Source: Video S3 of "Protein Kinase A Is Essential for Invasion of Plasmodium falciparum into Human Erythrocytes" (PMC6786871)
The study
The authors work on Plasmodium falciparum blood stages and ask what the catalytic subunit of protein kinase A (PfPKAc) does in the cycle inside human red blood cells. In the PfPKAc:loxP line, rapamycin activates a split Cre recombinase (DiCre) that cuts out part of the pfpkac gene; DMSO is the control treatment.

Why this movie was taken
It is one of the live-imaging examples of rapamycin-treated PfPKAc:loxP parasites (NF54 background according to the methods). Parasites were treated from the ring stage, purified magnetically as late schizonts and added to fresh human erythrocytes just before filming. Single bright-field panel, no fluorescent marker, inverted microscope, 37°C. The printed clock runs from 00:00 to 08:24, read as minutes:seconds; about half of the 505 frames are repeats. No scale bar is seen in the first and last frames, and these show different arrangements of cells, so the field may shift.

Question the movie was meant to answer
After rapamycin treatment, what do the parasites and the surrounding red blood cells do over time, and how do they interact?

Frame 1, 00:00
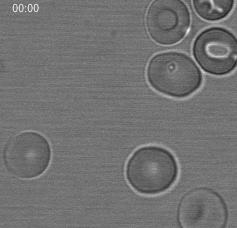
The system is the step at which *Plasmodium falciparum* moves from one red blood cell to the next. A mature schizont packs some 16 to 32 merozoites around a clump of haemozoin, then ruptures its vacuole and the host membrane to release them. From other work, a merozoite that touches an erythrocyte deforms its membrane for about 10 seconds, turns its apical end toward it, and discharges micronemes and rhoptries. AMA1 and the RON complex then form a tight junction, and actomyosin pulls the parasite inside in another 10 seconds or so; most invaded cells crenate about half a minute later (PMC4344246). PKA phosphorylates the cytoplasmic tail of AMA1, so excising *pfpkac* asks which of these steps, from egress to entry, needs the kinase.

At the start, the visible erythrocytes are smooth-edged and without spikes, and their central dimples appear as rings, a slit or a three-armed fold, consistent with normal discocytes and cupped cells seen at different tilts and focal heights. They are not free of visitors. A small round refractile spot lies over the face of the oval erythrocyte, a bright body sits on the edge of a paler cell with a round dimple, and another lies just inside the far rim of the slit-dimpled cell at the border of the field. All three have merozoite size, so attachment may already have begun; one frame cannot separate bound parasites from pits or vacuoles. No pigment-filled schizont is in view.

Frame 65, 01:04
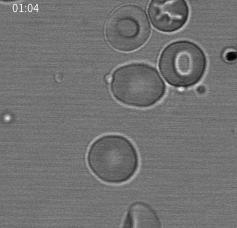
Merozoites are free and holding on to erythrocytes, but none is seen getting in. The refractile spot on the oval erythrocyte passes from over its face to its edge by about 00:16 and stands outside the outline by 00:24, so it is a surface-bound merozoite. For about a second at 00:02 the membrane around it looks puckered, either a brief deformation or a second small body crossing the face. The merozoite on the slit-dimpled neighbour starts just inside the outline and is at the rim by about a minute; it stays near the same end of the dimple while that cell turns by some 65 degrees, which points to firm adhesion rather than chance overlap.

Other merozoites bind only briefly. The one on the paler cell leaves it by about 00:17. Another rides the slit-dimpled cell's rim from about 00:11 to 00:27, crosses the gap, touches the paler cell near 00:48 and drifts off.

A compact, very dark body drifting in is probably haemozoin in a residual body, implying that a schizont ruptured out of view.

The two firm contacts last about a minute, longer than normal entry takes, yet the hosts show no lasting deformation or spikes. Attachment thus appears to work, while entry is not evident; loss of PKA-dependent AMA1 phosphorylation could explain this, but bright-field cannot test it.

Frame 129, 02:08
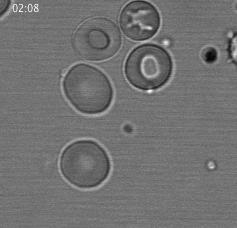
The two merozoites still hold their host cells without entering. The one on the oval erythrocyte stays at the same end as that cell turns and separates from its neighbour. Its contrast comes and goes, as expected if it rocks through focus on its attachment, so fading alone is not entry. The other remains a bright point on the rim of the slit-dimpled cell, whose dimple now looks more like a ring. Neither host visibly wraps around its parasite, so a stall after attachment but before internalisation is still the best reading.

Other bodies behave differently. One drifts away from beneath the ring-dimpled cell's rim, and another touches its far side again and again, near 01:45, from 01:56 to 02:00 and near 02:06, standing off in between; this is reversible contact. The pigmented body also comes beside this cell near 01:20 to 01:25, then moves away. Its round rim around off-centre pigment supports a membrane-bound residual body.

A spiky erythrocyte with small knobs at its edge now enters view. Its crenation is a response to merozoites: Movie S2, an adjoining part of the same recording, shows it smooth-sided on one flank, buckled under several merozoite-sized bodies about 28 seconds before this movie opens, and spiky all round within about 10 seconds. These parasites can therefore still deform a host strongly and trigger its crenation.

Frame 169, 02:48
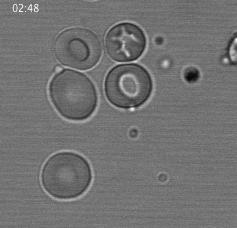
The two bound merozoites stay on the outside of their host cells for another 40 seconds, so the stall after attachment goes on. The one on the oval erythrocyte now sits in the notch where that cell meets its neighbour, and the host membrane beside it has become a slight corner. The merozoite could be pulling on the membrane, but adhesion or crowding between the two red cells would also draw out such a point, and no pit or wrapping follows. The merozoite on the rim of the ring-dimpled cell travels with its host without sinking in.

Unbound merozoites provide the contrast. One approaches to about a body width below that rim, hovers, then falls behind; another lingers beside the erythrocyte with the branched fold and separates by 02:48. Proximity therefore does not guarantee capture, and most encounters here look like diffusion or flow.

A bead stays on the spiky cell while shifting around its visible edge, as expected if a bound merozoite is carried by cell rotation. The other erythrocytes remain unspiked.

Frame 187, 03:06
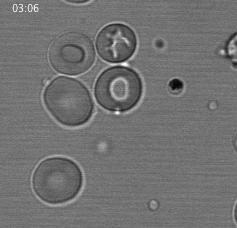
A third merozoite now makes contact with an erythrocyte: the free body beside the ring-dimpled cell closes in, touches the rim by about 02:57, then travels along it into the cleft with the branched-fold neighbour by 03:06. Host rotation cannot explain this path, because the host turns the other way: its dimple swings about 25 degrees and its resident merozoite about 15 degrees in one direction, while the newcomer moves some 35 degrees in the opposite one. The newcomer probably slides or rolls on weak, renewable contacts; gliding motility is possible, but flow or random motion would look similar. A tight junction should fix it in place, so its mobility suggests none has formed yet.

The two older attachments remain external. The oval cell's merozoite fades but stays at its flattened shoulder, without wrapping, so the stall persists.

The pigmented body again shows off-centre haemozoin inside a round rim, strengthening the residual-body reading. Other free merozoites stay unbound, and the hosts of the attached merozoites remain unspiked.

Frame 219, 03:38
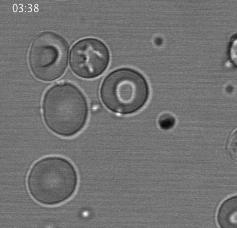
The third merozoite does not settle in the cleft; it makes brief contacts and moves on. It passes along the ring-dimpled cell's rim until about 03:16, lies free in the gap from 03:17, nears the same rim again at 03:21, then overlaps the oval cell's edge from 03:23 to 03:25, partly inside its outline. From 03:27 to 03:32 it is wedged between the two cells, a small dark pit shows in the oval cell's rim beside it at 03:33, and by 03:34 it stands clear. It can probably press into a membrane for a second or two without being held. Such reversible contact suggests weak surface binding without a tight junction; Brownian motion and confinement between red cells could account for the path without active gliding. A smaller refractile body meanwhile crosses the oval cell's face from 03:20 and reaches the opposite edge by 03:38, so a spot inside an outline need not be an entered parasite.

The older attachments are firmer. The oval cell turns slightly and its merozoite goes with it, from the shoulder to the junction with the neighbouring cell, still external. The one on the ring-dimpled rim also stays put, now more than three minutes without entry. The neighbour's dimple becomes a crescent as its outline narrows, most likely by tilting rather than deformation by a parasite. No new erythrocyte develops spikes.

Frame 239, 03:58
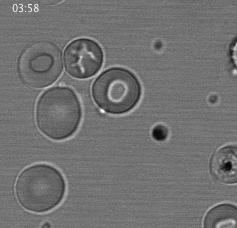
An infected cell now comes partly into view: compact haemozoin lies in a granular interior inside a host outline. It looks quite unlike the smaller pigmented residual body, and its clumped pigment marks a later-stage parasite, trophozoite or schizont, that has not egressed; too little of it is visible to say which.

The mobile merozoite again fails to hold. It touches the ring-dimpled rim at 03:41, stands just off at 03:42, then lies on that rim close to the resident merozoite from 03:43 to 03:47. By 03:48 it is back in the gap, where it blurs and fades over the next five seconds, probably leaving focus. The resident moves about 20 degrees around the rim while the dimple's long axis turns about 30 degrees the same way, so it is carried by its host, perhaps with a little slip. This is firm attachment, still without wrapping or entry.

The oval cell's merozoite also remains external in its notch. The neighbour's crescent dimple returns to a full ring, supporting tilt rather than deformation.

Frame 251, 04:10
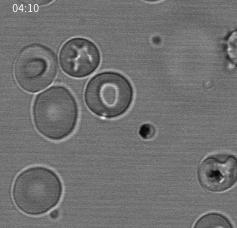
The ring-dimpled cell keeps turning and its merozoite turns with it: the parasite moves about 20 degrees from the lower flank to the base of the rim while the dimple's long axis swings some 30 degrees the same way, so firm attachment again explains the motion. By 04:08 to 04:10 part of its bright signal lies just inside the outline. Host tilt carrying the parasite slightly over the face is the likeliest cause, although a shallow indentation is possible; no wrapping or spiking accompanies it.

A free merozoite-sized body reaches the lower solitary erythrocyte around 04:06 and is still beside its rim at 04:10, too brief to separate adhesion from a chance encounter. The oval cell's merozoite becomes hard to distinguish as the two hosts close together, which does not show entry.

More of the infected cell is now visible, and its outline has a deep notch. Its pigment is still enclosed, but the parasite may not fill the host, or the host membrane may be folded. It shows no rupture.

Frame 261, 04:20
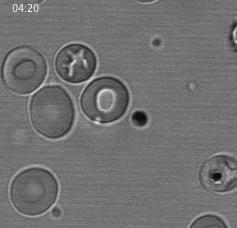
The merozoite on the ring-dimpled cell is rocking on its attachment rather than entering. Its signal lies almost wholly outside the rim at 04:12 to 04:13, then straddles it again from 04:15, with a fainter spot just inside. This reversal argues against progressive internalisation and favours small tilts of parasite and host, although a shallow, reversible pinch of the membrane is not excluded. Firm attachment without wrapping has now lasted more than four minutes.

The merozoite-sized body at the solitary erythrocyte behaves differently: it parts from the rim around 04:14 and is back close to it by 04:20. Such loose contact suggests weak binding or confined diffusion.

The infected cell turns, carrying its notch around to an adjacent side. The notch stays visible from both angles, so a fold or indentation of the host is likelier than an optical edge; the pigment remains enclosed and no merozoites escape. The residual body also turns, bringing its haemozoin across nearly the whole profile, and nears the ring-dimpled cell without clear contact.

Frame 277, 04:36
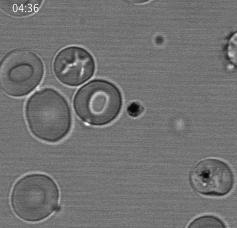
The solitary erythrocyte now holds its visitor a little better. Its merozoite-sized body overlaps the rim from 04:23 to 04:26, stands just off it at 04:27 to 04:28, then stays pressed to much the same spot from 04:29 to 04:36. A brief contact may be becoming attachment, but seven seconds is too short to be sure, and the host neither dimples deeply nor spikes.

The older attachments stay stalled. The ring-dimpled cell's merozoite remains on the outer rim as its host rocks, and the oval cell's merozoite shows again at the corner beside its neighbour, so its earlier fading was not entry. The residual body touches the ring-dimpled cell around 04:28 to 04:31, then separates, so it does not adhere.

The infected cell comes fully into view, intact. Its notch now appears as a shallow indentation, so its apparent depth depends on viewing angle; tilt of a folded host is likely. Pigment sits to one side, and a less granular region suggests the parasite may not fill the cell, which need not be a fully segmented schizont.

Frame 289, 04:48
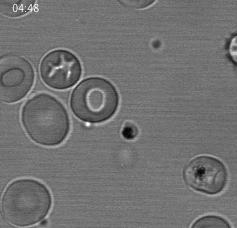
The merozoite on the solitary erythrocyte keeps contact but not a fixed position. It stays on one part of the rim until 04:44, then shifts roughly 20 degrees along it by 04:48. That cell's round dimple gives no rotation marker, so either the host turned or the parasite slid on weak adhesins. This is sustained contact rather than a secure grip, and the host neither wraps nor spikes.

The ring-dimpled cell's merozoite again moves with its turning host. A faint spot just inside the rim around 04:38 to 04:42 is gone by 04:48, when the parasite lies wholly outside. That reversal further weakens any reading of progressive entry. The oval cell's merozoite shows at the shoulder at 04:40, then fades, most likely from focus or overlap.

The infected cell stays intact, its haemozoin clumped. A curved boundary now separates the granular region from a smoother one, perhaps the parasite's edge or a host fold. No egress is seen.

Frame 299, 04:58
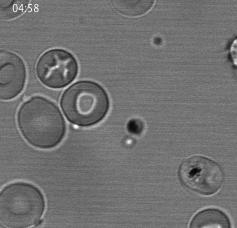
The attached merozoites stay stalled outside their hosts, while a free one tries a non-host surface. This free body rises into focus below the residual body, meets it around 04:55 to 04:56, and stands slightly off it by 04:58. A contact of a second or two suggests chance collision or weak stickiness; diffusion or flow explains it without gliding.

The ring-dimpled cell's merozoite shifts slightly around the lower rim as the dimple turns the same way, so its host still carries it. It overlaps the outline around 04:53 to 04:56 but protrudes again by 04:58. The oval cell's merozoite reappears at its shoulder beside a small corner in the host membrane. Local pulling is possible, but the neighbour is still close enough to contribute, and no wrapping follows.

The solitary cell's merozoite moves along with its drifting host, wavering only slightly around the rim, which supports sustained attachment. The infected cell remains intact, its haemozoin and refractile granules confined to one side; that makes a fully segmented schizont less likely.

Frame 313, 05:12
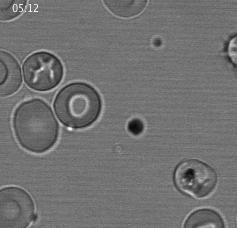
The resident merozoite on the ring-dimpled cell swings inward and back without entering. Its spot straddles the rim at 05:03, lies dimmer and wholly inside the outline at 05:04 to 05:06, then returns outside by 05:12. This is its clearest inward excursion since the opening 40 seconds, when it also lay over the host's face before moving out to the rim. The seconds-long reversal fits rocking over that face better than junction-driven entry, which should not back out; a shallow, transient indentation remains possible.

The oval cell's merozoite again flickers in and out of focus. At 05:10 it sits by a sharp corner in the host membrane with a gap to the neighbour, modestly favouring local pulling, but no wrapping follows.

The solitary cell's merozoite keeps contact while shifting about 20 degrees along the rim. The free body touches the residual body until about 05:03, then leaves and defocuses, so it does not adhere.

The infected cell's bright fold appears and fades as its outline becomes angular, probably from tumbling of a deformed host. It does not rupture.

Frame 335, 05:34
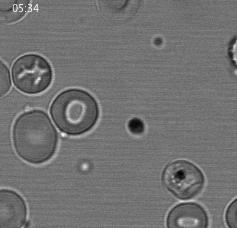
The stall after attachment continues on all three hosts. The ring-dimpled cell turns slightly clockwise and then partly back, and its merozoite swings about 15 degrees around the rim and partly back with the dimple. This carries it toward the cleft beside the oval cell by about 05:19 to 05:23, where it may touch both membranes, but neither wraps around it. The branched-fold cell turns too, with no visible parasite, so host rotation itself is probably passive.

The oval cell's merozoite stays visible at its flattened end. The corner in that host has smoothed while the parasite remains, so the sharp shape was not a lasting pull and may have been only cell packing. The solitary cell's merozoite still travels with its host.

The free body leaves the residual body's vicinity and drifts more than a cell diameter without capture. A bead reappears beside the spiky cell.

The infected cell meets an uninfected erythrocyte around 05:23 and stays against it; cytoadhesive knobs could contribute, but simple settling suffices. Its fold and pigment persist, without egress.

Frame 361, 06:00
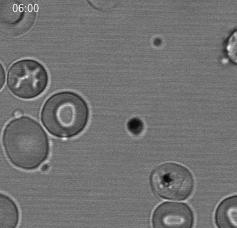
A second merozoite now touches the oval cell. The free body drifts out of focus near its lower end around 05:47, and a merozoite-sized body, most likely the same one, touches that end at 05:51. It moves about 20 degrees along the rim by 05:56, more than its host turns, then nearly keeps pace with the host to 06:00. That sequence suggests rolling or sliding on weak contacts; nine seconds cannot prove attachment.

The older parasite fades around 05:51 and reappears fully outside. The membrane peaks toward it at 05:56 with no neighbour at that point, then rounds off by 06:00, so brief local pulling is now more plausible than cell packing alone, yet no wrapping follows.

The ring-dimpled cell turns about 25 degrees with its merozoite, which straddles the rim at 05:56 and protrudes again by 06:00. The parasite-free branched-fold cell turns similarly, supporting passive rotation.

The infected cell's fold fades as its outline smooths, probably through tilt; it remains intact against its neighbour.

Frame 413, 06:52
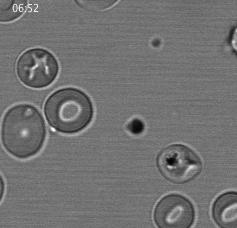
The second merozoite lets go of the oval cell, then comes back and goes over its surface. It holds the lower corner until about 06:05, hovers a body width off, and is clear by 06:10. A similar body approaches that end again from 06:30, touches it at 06:38, stays on the rim to 06:45, then passes onto the host's face and reaches its middle by 06:52 as a bright, mobile spot. Its steady drift from rim to centre, with no pit, wrapping or spiking, fits a parasite moving across the outside of the cell, in front of it or behind it. It travels about half a cell length in some seven seconds; gliding, rolling on weak contacts or simple diffusion could each do this.

The older merozoite keeps its hold. Its spot lies inside the outline from 06:12 to 06:24, apart from a moment at the rim at 06:16, returns to the rim from 06:26 to 06:46, then lies about a body width inside at 06:52. The reversals favour tilt carrying it over the face; entry cannot be excluded from this frame alone.

The ring-dimpled cell turns nearly 50 degrees and its merozoite about 40 with it. The parasite swings inside the rim from 06:36 to 06:41, comes out again and ends in the cleft, clearly external.

The infected cell separates from its neighbour by 06:26, so that contact was not lasting adhesion. Its fold deepens again with pigment enclosed, without egress.

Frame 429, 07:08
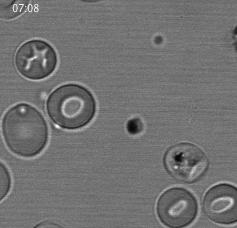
A mobile merozoite finishes crossing the oval cell without being caught. Its bright spot sits near the middle of the face until 06:55, moves toward the tapered end, overlaps the older merozoite's spot there at 06:57, and a blurred body of the same size stands outside that end at 07:00. It touches the end at 07:01 to 07:03, then crosses the gap to the ring-dimpled cell's rim by 07:08. If this is one body, it traversed the length of a cell in about 15 seconds and came off the far side, so it was never inside. Weak, renewable contacts explain this, whether the motion came from gliding, flow or diffusion.

The oval cell's older merozoite lies within its host's outline for the whole interval, longer than in its earlier excursions, but entry is still unproven. The spot shifts from about a body width inside the edge to just beneath the host's tapered end by 07:05 to 07:08. An external parasite lying over a tilted face would look the same, as the crossing body has just shown, and no pit or spiking marks an entry site. The membrane tapering toward the parasite suggests local pulling, though host shape alone could produce it.

The resident stays external on the ring-dimpled cell's opposite side and remains with it as the cleft opens. The infected cell keeps its pigment and fold, without egress.

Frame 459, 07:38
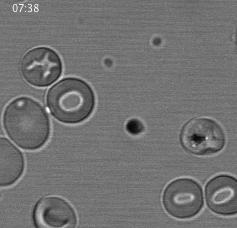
A mobile merozoite samples several red cells without committing to any. Sitting just off the ring-dimpled cell's rim at 07:08, it touches that rim at 07:13, lies in the cleft against the oval cell's end from 07:15 to 07:17, rides the branched-fold cell's rim from 07:18 to 07:21, is back on the ring-dimpled cell's upper rim at 07:23, and is free by 07:26. It then defocuses and probably becomes the dark dot farther out at 07:38. If this is one body throughout, its contacts are weak and reversible, and Brownian motion among crowded cells suffices.

The resident contrasts sharply: as its host's dimple turns about 30 degrees, it turns the same way, wedging against the oval cell but remaining external.

The oval cell's merozoite stays within the outline, nearing the edge and dimming at 07:23 to 07:28, then brightening slightly deeper. This fits rocking or tilt, but the longer stay makes entry harder to dismiss. No host spikes. The infected cell tumbles, its fold becoming an edge indentation, without egress.

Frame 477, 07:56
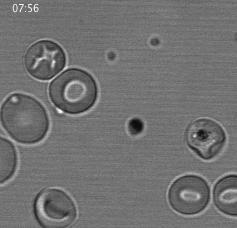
The separating red cells now show which host the wedged merozoite holds. As the ring-dimpled and oval cells drift apart from about 07:41, the parasite leaves with the ring-dimpled cell and shows no visible tether to the other. Its host's dimple turns almost 30 degrees back by 07:56, and the merozoite swings the same way by the same amount, still outside the rim. The parasite-free branched-fold cell also turns that way, so no parasite motor is needed. Firm binding to one host without wrapping therefore continues.

The oval cell's merozoite returns to the edge at 07:43 and straddles the outline at 07:44, shows at the rim again near 07:54, and is about a body width inside by 07:56. This reversal weakens the entry reading left open by its long stay inside, and favours a surface-bound parasite rocking with its host.

Two defocused free bodies drift without capture, and no host spikes. The infected cell's indentation becomes a pointed lower fold from about 07:47, probably as a buckled host tumbles; its pigment stays enclosed, without egress.

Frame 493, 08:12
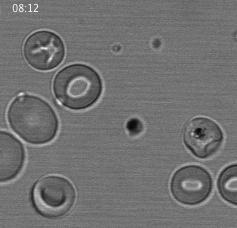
The oval cell's merozoite comes back out of its host's outline, which settles the longest doubt so far. It lies inside the edge until about 08:06, reaches the rim at 08:07 and protrudes beyond it from 08:09, with a fainter spot just beneath. A parasite sealed in a vacuole should not re-emerge, so this was very probably an external merozoite carried over the cell's face by tilt. The inner spot could be the parasite's other end or a shallow membrane pinch.

The ring-dimpled cell's merozoite shows the opposite phase of the same rocking: it protrudes until about 08:04, then straddles the rim, and over the whole interval it turns some 12 degrees with the dimple. Both attachments thus persist for minutes without wrapping or host spiking, consistent with failure between attachment and completed entry.

The two free bodies hover and shift in focus without capture. The infected cell's pointed fold becomes shallower, probably through tilt, and its haemozoin stays enclosed.

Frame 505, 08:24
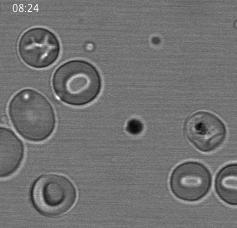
The movie ends with both long-held merozoites still stalled on the surface. The oval cell's parasite lies inside the outline at 08:14 to 08:16, returns to the rim at 08:18, then sits about a body width inside from 08:20 to 08:24. Such rapid reversals support rocking over a tilted host face, so this final inward position is not evidence of entry. The ring-dimpled cell's merozoite straddles the rim, then protrudes again, with no wrapping.

A free body drifts near the ring-dimpled cell's upper rim and ends unbound in the gap beside the branched-fold cell. Another probably passes over the oval cell's lower neighbour into their cleft by 08:22, without proven attachment. The infected cell stays intact.

Overall, adhesion persists while no entry is seen, consistent with PfPKAc acting after attachment. No cell in this field newly crenates, but the spiky one had crenated under merozoites just before, so absent spiking on two hosts does not show that host stimulation is lost. In other work, merozoites lacking PKAc deform and crenate hosts at control frequency and place AMA1 with RON4 at the attachment site, yet do not enter (PMC6530879). Blocked AMA1-tail phosphorylation is a plausible cause of such a late failure; this movie cannot test it.

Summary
A *Plasmodium falciparum* merozoite normally grips an erythrocyte, deforms and reorients on it, then builds a tight junction and enters, all within about half a minute. Here gripping persists and entry is not seen. At 00:00 the oval erythrocyte already carries a refractile body, which proves surface-bound by about 00:24; another sits on the slit-dimpled cell, later called ring-dimpled. Both stay until 08:24. The ring-dimpled cell turns about 135 degrees and its merozoite about 125 with it. The oval cell's parasite lies inside the outline from about 06:47 to 07:42, but is at the rim by 07:43 and protrudes from 08:09 to 08:12. That return fits an external parasite carried over a tilted face. Other merozoites bind weakly: one visits two cells between 02:57 and 03:47, another crosses the whole face of the oval cell from 06:45 to 07:00 and comes off the far end, and another stays on a solitary erythrocyte from about 04:29 to at least 05:34. A probable residual body implies earlier rupture out of view. An infected cell, visible from about 03:50, never egresses.

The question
After rapamycin, merozoites bind erythrocytes, two of them for more than eight minutes, yet none visibly enters. In the DMSO control (Movie S1), merozoites indent hosts and are no longer seen at the surface within roughly 20 seconds of contact. The long-held hosts mostly turn, tilt and drift, with brief local peaking but no wrapping and no spikes. The spiky cell is different: Movie S2 is an adjoining part of the same recording and starts 28 seconds earlier. It shows that cell buckled under several merozoites and crenating within about 10 seconds, so these parasites can still deform and stimulate a host. S2 also shows the ring-dimpled cell's merozoite arriving about 16 seconds before this movie opens, with no comparable host buckling. The movie answers only partly what PfPKAc does: it has few parasites and no marker, and their release was not filmed. The final inward position at 08:24 cannot exclude entry on its own.

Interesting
One burst gave two outcomes: crenation of one host, and a quiet minutes-long hold on two others. In other work, blocking AMA1–RON2 stops entry but still allows echinocytosis, whereas blocking Rh5–basigin prevents it (PMC4344246). PKAc-null merozoites deform and crenate hosts at control frequency, and AMA1 and RON4 meet at their attachment sites (PMC6530879). General loss of rhoptry discharge is therefore unlikely; a late block, involving AMA1 phosphorylation or another PKA target, fits better. The quiet hosts may have met merozoites that never oriented or discharged. Confidence is moderate. Calcium imaging in erythrocytes and RON4 staining of individual attached merozoites would test this.

Merozoites show two grades of binding: a minutes-long hold and brief, repeated contacts, including travel over a cell's face. They could differ in apical orientation, adhesin secretion or time since egress. I am fairly sure of the behaviours, but not of each free body's identity. Optical tweezers, timed from egress, and a motor inhibitor would separate adhesion, gliding and diffusion.

The infected cell, followed across both movies for nearly nine minutes, keeps clumped haemozoin beside a recurring host fold without rupture. PKAc loss does not delay egress in other work (PMC6530879), so an immature or abnormal parasite is likelier than blocked egress. Confidence is low; longer filming with DNA and membrane dyes, compared with DMSO, would decide.

